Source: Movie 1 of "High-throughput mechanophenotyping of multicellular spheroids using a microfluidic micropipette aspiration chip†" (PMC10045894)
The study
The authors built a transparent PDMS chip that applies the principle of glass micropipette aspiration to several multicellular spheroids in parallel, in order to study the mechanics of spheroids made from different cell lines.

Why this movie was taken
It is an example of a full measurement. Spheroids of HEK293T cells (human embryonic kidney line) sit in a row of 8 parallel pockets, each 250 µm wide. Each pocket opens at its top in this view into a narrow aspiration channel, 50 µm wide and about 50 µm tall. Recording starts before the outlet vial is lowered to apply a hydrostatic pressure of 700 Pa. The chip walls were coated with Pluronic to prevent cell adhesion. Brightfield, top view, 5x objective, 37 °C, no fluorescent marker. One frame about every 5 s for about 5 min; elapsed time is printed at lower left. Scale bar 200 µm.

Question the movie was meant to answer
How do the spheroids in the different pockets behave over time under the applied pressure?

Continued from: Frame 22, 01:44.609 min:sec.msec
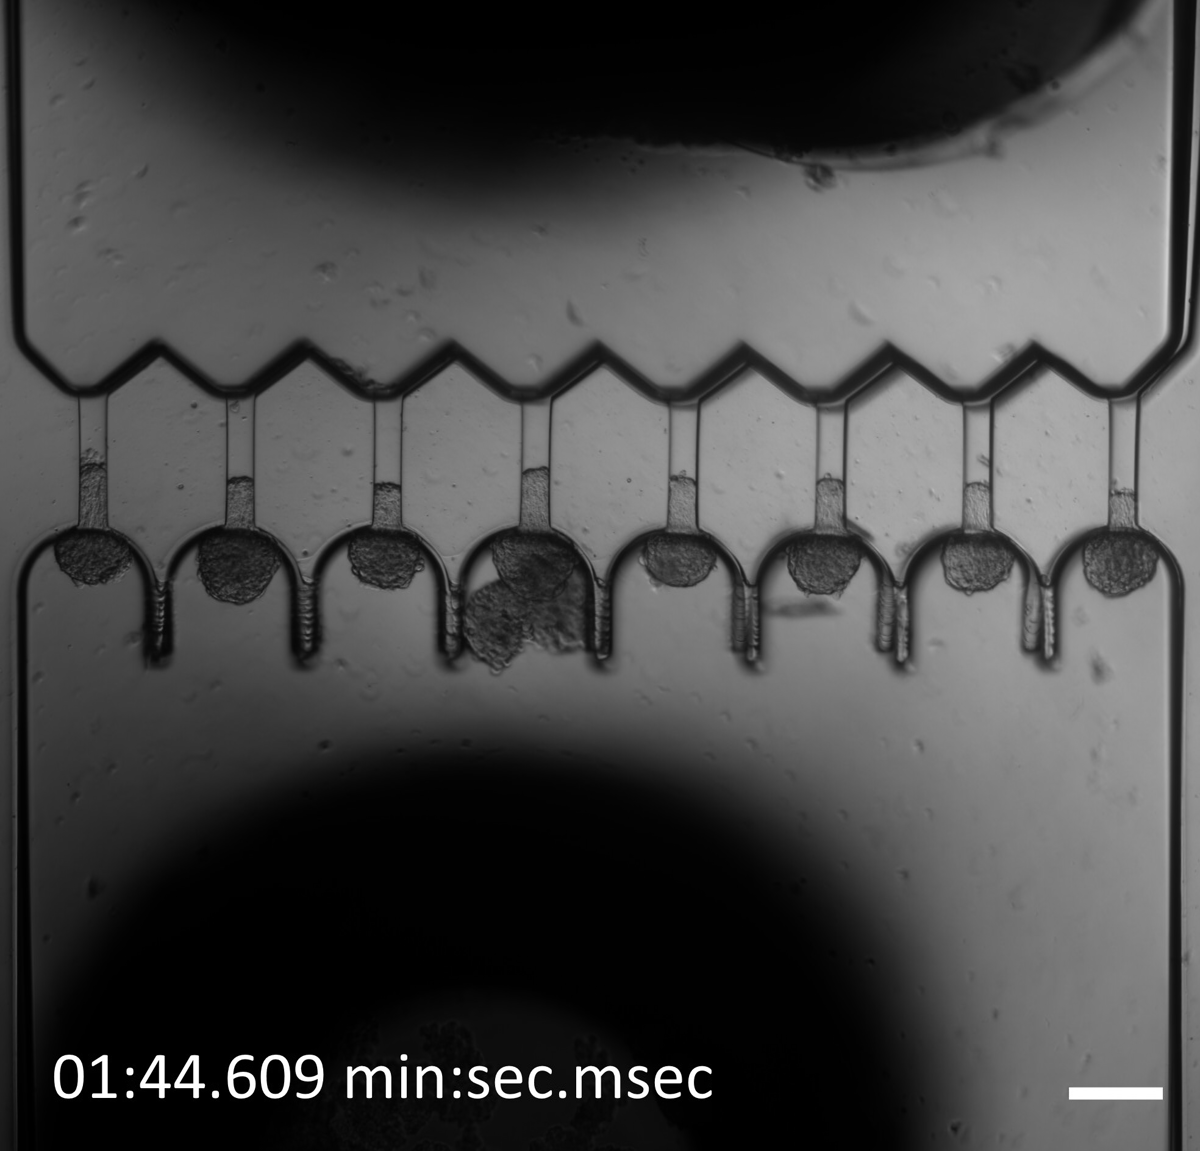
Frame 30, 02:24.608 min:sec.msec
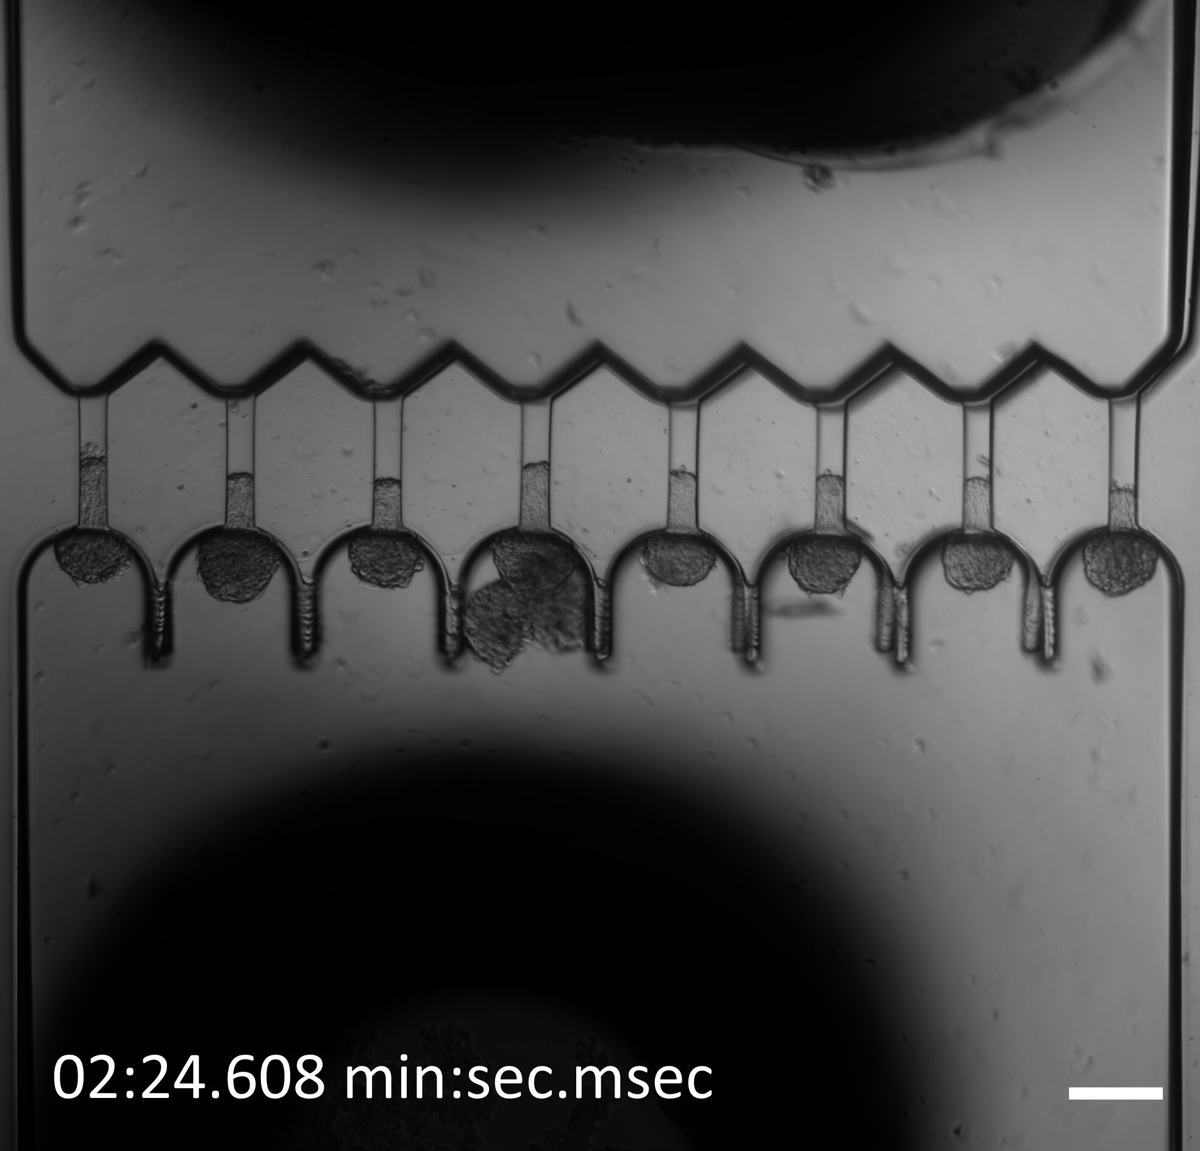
The spheroids keep flowing slowly into their channels. Over these 40 s every front gains another 8–14 µm, still about 0.2–0.35 µm/s and without jumps. The pace is only slightly below that of the previous interval, which favours viscous flow as the main process over leftover elastic stretch, although a little may still be fading. For tissue to keep advancing like this, cells probably slide past one another as cadherin contacts turn over and cortical actin relaxes, although single exchanges remain unresolved. Using the standard aspiration model and ignoring the opposing capillary stress, this rate implies a tissue viscosity of at most roughly 5,000–9,000 Pa·s.

The sixth and eighth spheroids gain least, about 8 µm each, which supports a real but small difference in flow, perhaps from higher viscosity, surface tension or wall friction. The first gains most, and the fifth and seventh about as much as the fourth, so the fourth's clumps, which creep forward only a micrometre or two, are not clearly speeding it up. All tongues stay compact and joined to their bodies, and the first column's loose cells remain just ahead of its front, so adhesion holds while tissue rearranges. Behind the fifth body, the out-of-focus patch of cells now stands about 10 µm clear of the rear edge.

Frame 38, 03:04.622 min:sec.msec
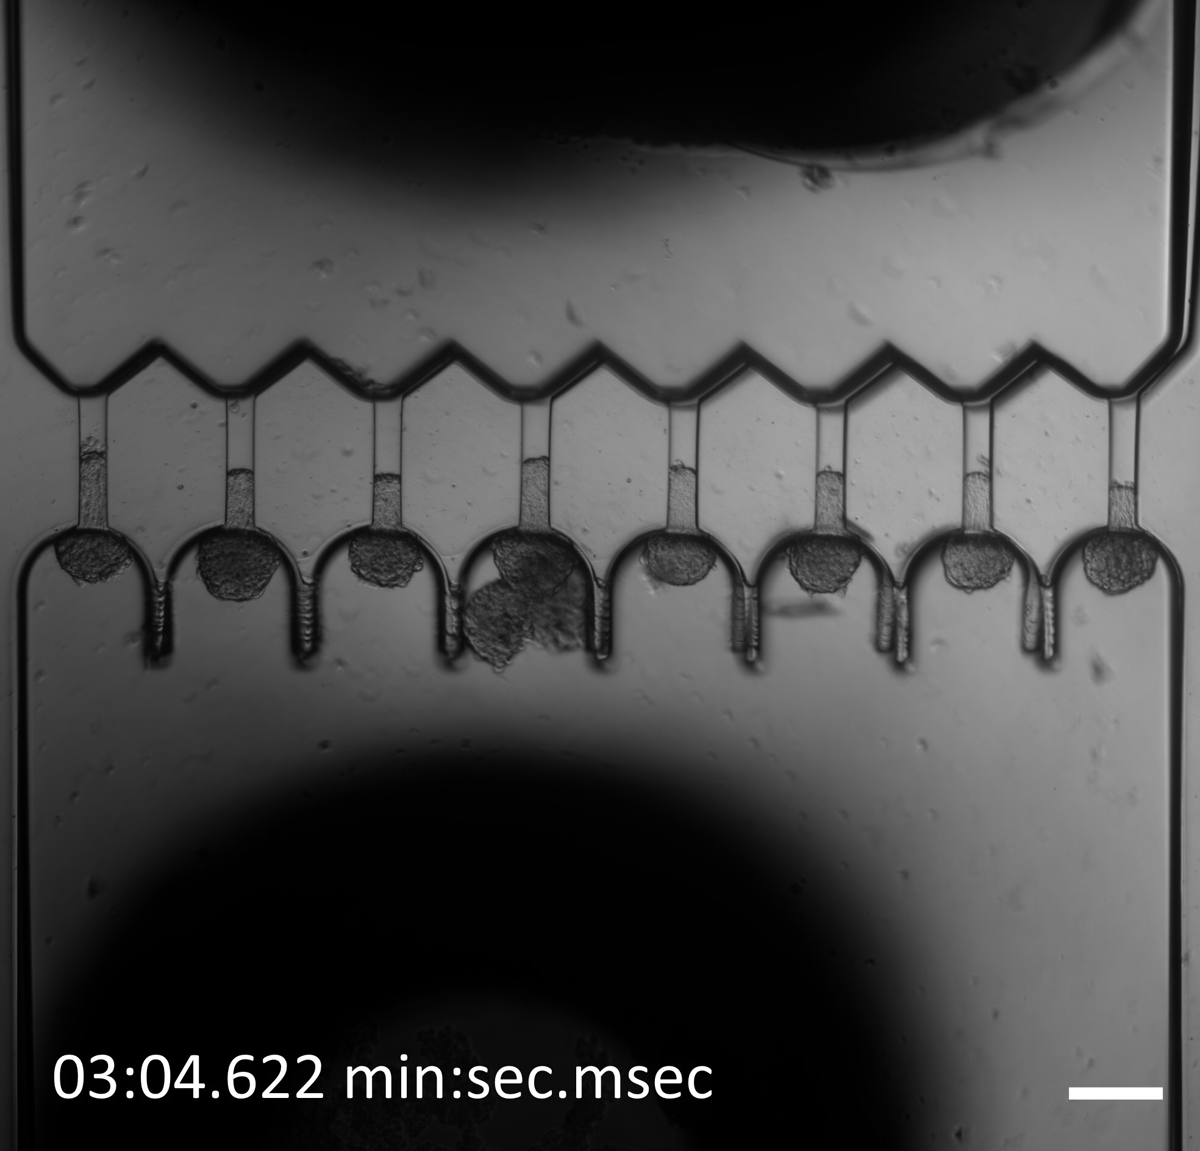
The spheroids keep flowing as a cohesive tissue, and they show no sign of actively resisting the pull. Over these 40 s each front creeps forward by about 6–12 µm, or 0.15–0.3 µm/s. This is close to the earlier pace, though slightly lower in most channels. In some other aggregates, cells under aspiration reinforce actomyosin tension or contract in pulses, making the tongue slow or jerk back. No such retraction appears here, so strong contraction is unlikely and cells probably go on slipping past their neighbours, although gradual reinforcement could contribute to so mild a slowdown.

The eighth spheroid again gains least, about 6–7 µm, so its shorter tongue, about 95 µm against roughly 155 µm in the fourth, reflects slower creep as well as its smaller early entry. The fourth's clumps follow its body forward by about a micrometre or less at most points. All tongues remain continuous, so cell–cell adhesions still hold the tissue together.

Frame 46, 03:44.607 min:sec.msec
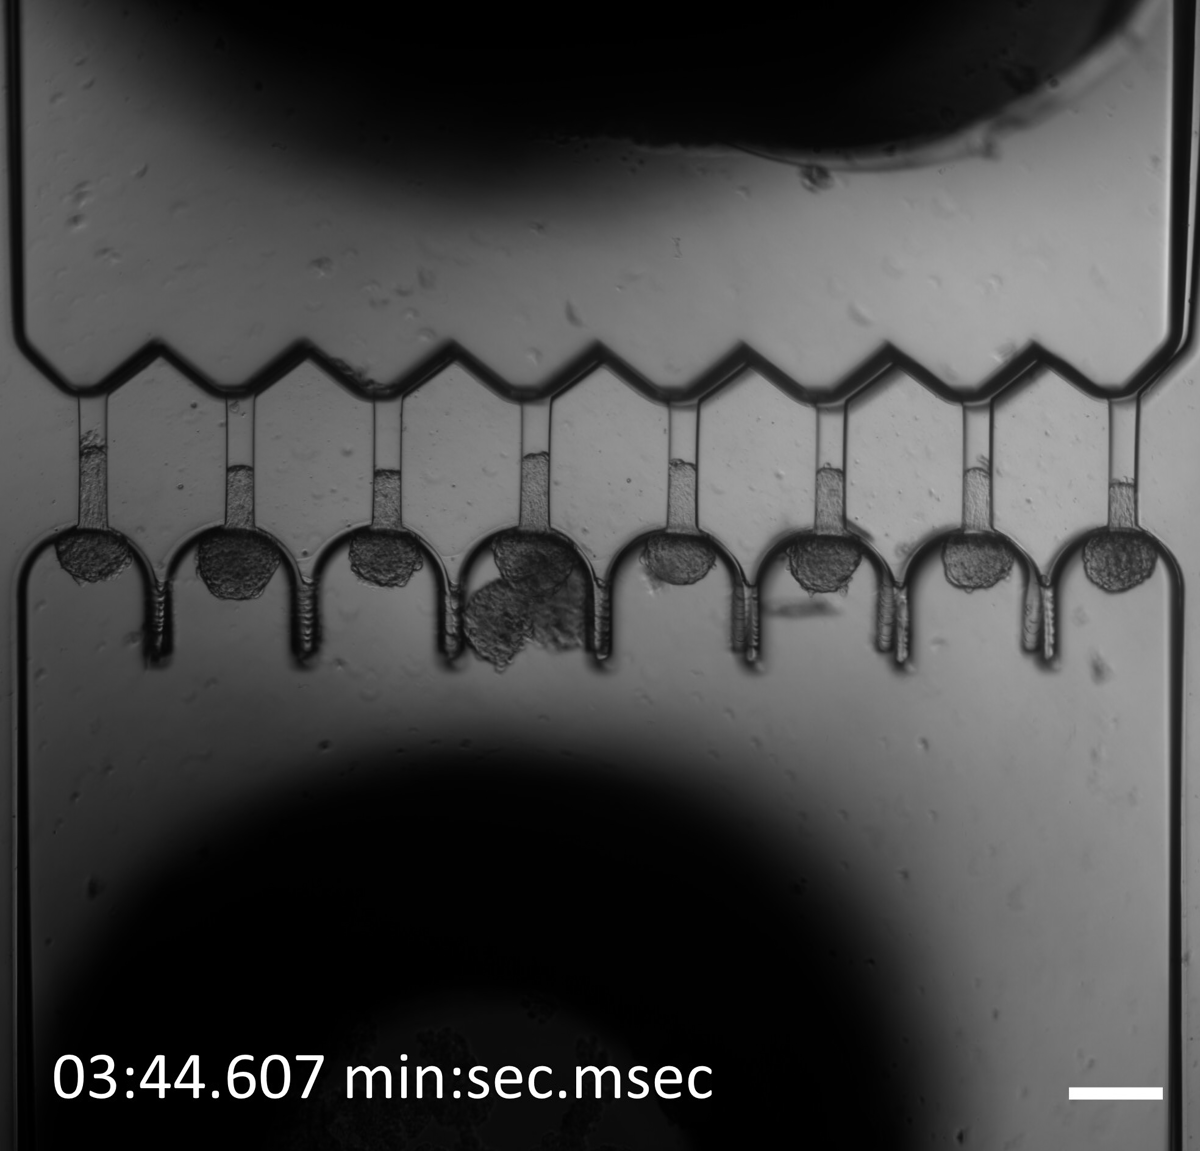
The spheroids continue to flow, perhaps a little more slowly: most fronts gain only about 7–10 µm over these 40 s, or roughly 0.16–0.25 µm/s, without jumps or retractions; the first, still fastest, gains about 12 µm. Small declines have now repeated in most channels, so a mild slowdown is likely and my case for purely steady viscous flow weakens. Slow elastic relaxation could still be fading, wall drag could grow as more tissue lines the channel despite the Pluronic, or cells could be strengthening their actomyosin cortex; these frames cannot separate these.

The sixth and eighth spheroids gain least, about 6.5 µm each, so a modestly slower flow in the eighth remains likely alongside its early lag, and the sixth now shares it. The first column's loose cells move forward with its front, consistent with being tethered to it or pushed by it. All tongues remain continuous, so cell–cell contacts still transmit the load. In the fourth pocket, the clumps barely advance, but the free tip of the left one swings a few micrometres sideways, so they are still being deformed or turned.

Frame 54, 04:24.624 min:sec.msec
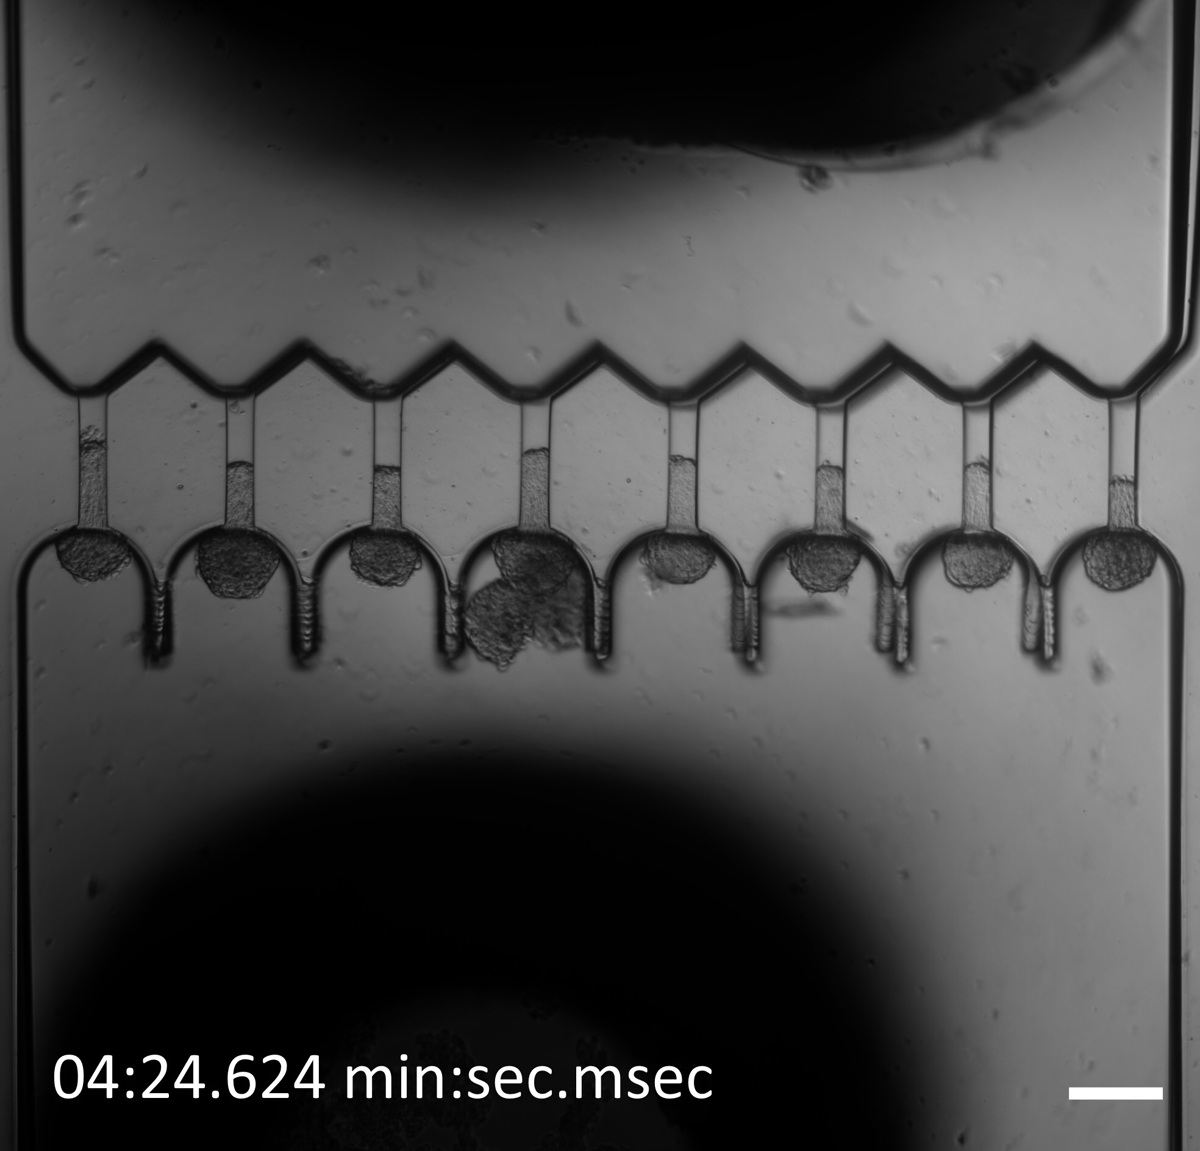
The spheroids keep creeping as cohesive tissues, and the slowing suspected last time has not clearly deepened. Most fronts gain about 8–11 µm over these 40 s, or 0.2–0.3 µm/s, without jumps or retractions. This gives no sign of progressive stiffening or of a stretch limit, though mild wall drag or cortical strengthening would still be hidden.

Since about 40 s, creep has added roughly 40–75 µm, or several cell diameters, to tongues that show no visible gaps or necking. Tissue at the rear of most tongues still moves at about 85–95% of the speed near the front, so tissue already inside stretches only a little. The tongues lengthen mainly by taking in new tissue, which means cells probably rearrange as they funnel through the mouth, with cadherin contacts turning over fast enough to permit flow yet still holding the tissue together.

The sixth and eighth spheroids again gain least, about 6 µm, so their slower flow looks persistent rather than like measurement scatter. The first column's compact front, ahead of all the others since entry, extends its lead over the fourth, even though the fourth's clumps still press behind that spheroid; those clumps confer no obvious speed advantage.

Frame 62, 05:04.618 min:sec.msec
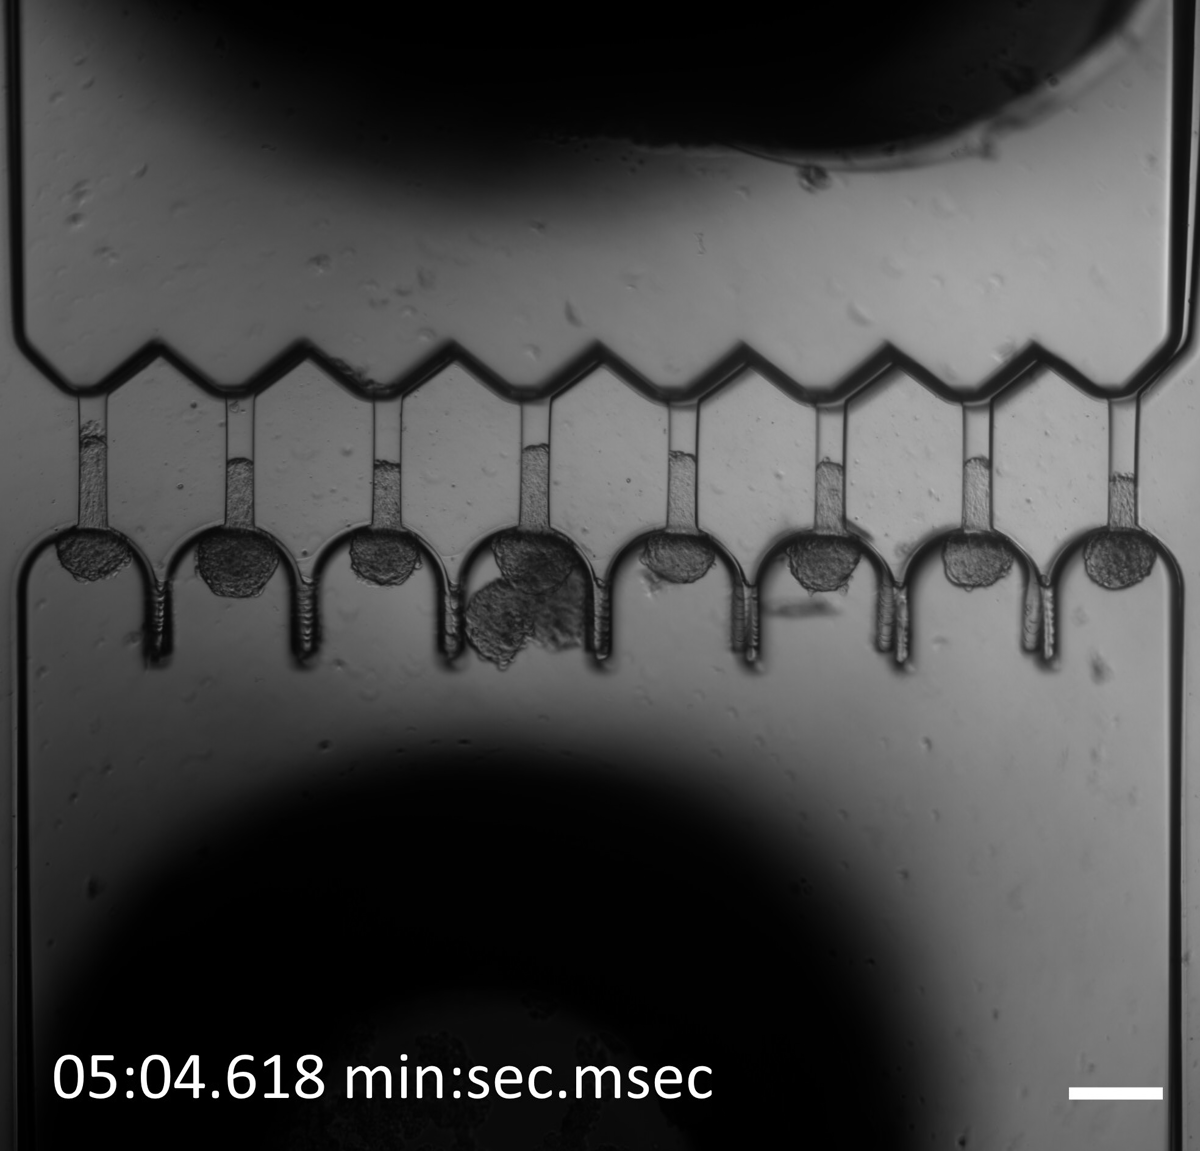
The spheroids are still flowing into their channels as the recording ends. Fronts gain about 7–11 µm over these 40 s, or 0.17–0.27 µm/s, close to the previous interval but about 15–30% below the pace of 1:05–2:25 in every channel. A mild slowdown is therefore real, yet it has nearly levelled off. Wall drag growing with tongue length, fading slow elasticity or actomyosin strengthening could each explain it. Nothing retracts, so active contraction is not evident.

Across the pockets, all eight spheroids share one response: rapid, largely elastic entry, then minutes of slow creep that is probably viscous, with cells exchanging neighbours as cadherin contacts turn over. Tongues now range from about 115 µm in the eighth to about 200 µm in the first; rather more than half of that difference existed by 1 min and slower creep added the rest.

All tongues remain continuous with their bodies, so adhesion has held where the load is carried. At the unloaded rear of the fifth body it looks weaker: the out-of-focus patch of cells now extends about 25 µm behind, with a gap opening between them. The fourth pocket's clumps have been pulled and turned slightly towards the mouth since early on, leaving its loading uncertain.

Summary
A HEK293T spheroid behaves as a viscoelastic tissue. Cell adhesion, largely N-cadherin in this line [PMC5936767], and cortical actomyosin tension (neither labelled here) hold it together and resist suction. At 0 s all eight spheroids were round and their channels empty. By 4.6 s each had pushed a tongue of about 43–76 µm into its channel, too fast for crawling or much neighbour exchange, so probably mainly elastic stretching. The tongues slowed over the next tens of seconds, reaching about 72–125 µm at 1 min. They then crept to about 115–200 µm by 5:04, at roughly 0.17–0.31 µm/s, without bursts, retractions or breaks. Creep slowed by about 15–30% in every channel between 1:05–2:25 and the last 80 s, mostly before 4 min. Rear and front of most tongues moved at nearly the same speed, so each column slid almost as a block and grew mainly by tissue entering at the mouth. This is probably viscous flow, with cells slipping past one another as they converge there, though no single exchange was resolved. Spheroid bodies flattened early, then were drawn slowly forward and shrank modestly.

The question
All eight spheroids respond in the same way: rapid entry, then minutes of slow, cohesive creep, with differences in extent. The movie answers this clearly for overall behaviour. The 0 and 4.6 s frames show entry; those from 1:00 to 5:04 show creep. The first tongue is longest and the eighth shortest throughout, partly from entry and partly from creep.

The mechanical interpretation is only partly answered. Entry falls within one frame interval, pressure is never released here to test recoil, and the cause of the slowdown is unknown. In the paper's movie of NIH3T3 spheroids, tongues recoil most of the way within about half a minute once 1500 Pa is removed, so stored tension can survive minutes of creep in that line; HEK293T may differ. Clumps make the fourth pocket's loading doubtful. One cell line at one pressure cannot yield surface tension or compare cell types.

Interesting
First, spheroids differ in creep as well as entry. From 1:00 to 5:04 the first, with loose cells about 30 µm ahead of its front, gained about 76 µm, the eighth and sixth about 43–46 µm. Weaker adhesion could speed flow; channel widths look equal within about 8%, but depth and seating are not visible. Confidence: high for the difference, low for the cause. Test: swap spheroids between pockets; label N-cadherin and reduce calcium.

Second, several bodies lost more visible area early than a thin tongue seems to account for; the fifth's visible part shrank by perhaps 20–30% by 4.6 s, while its tongue held about 6–7% of its volume. The body may have bulged in depth or beneath the wall's shadow, or fluid may have been squeezed from between cells. Confidence: low. Test: confocal volume and extracellular dextran.

Third, tissue outside the tongues is not inert. The fourth pocket's clumps moved 10–20 µm towards the mouth, mostly in the first 40 s, and the left one's tip later swung sideways. Behind the fifth body a patch of cells emerged from about 1:25 and stood about 25 µm clear by 5:04, either peeling off or left behind. Confidence: high for the movements, low for the cause. Test: image several depths, with labelled membranes, with and without suction.

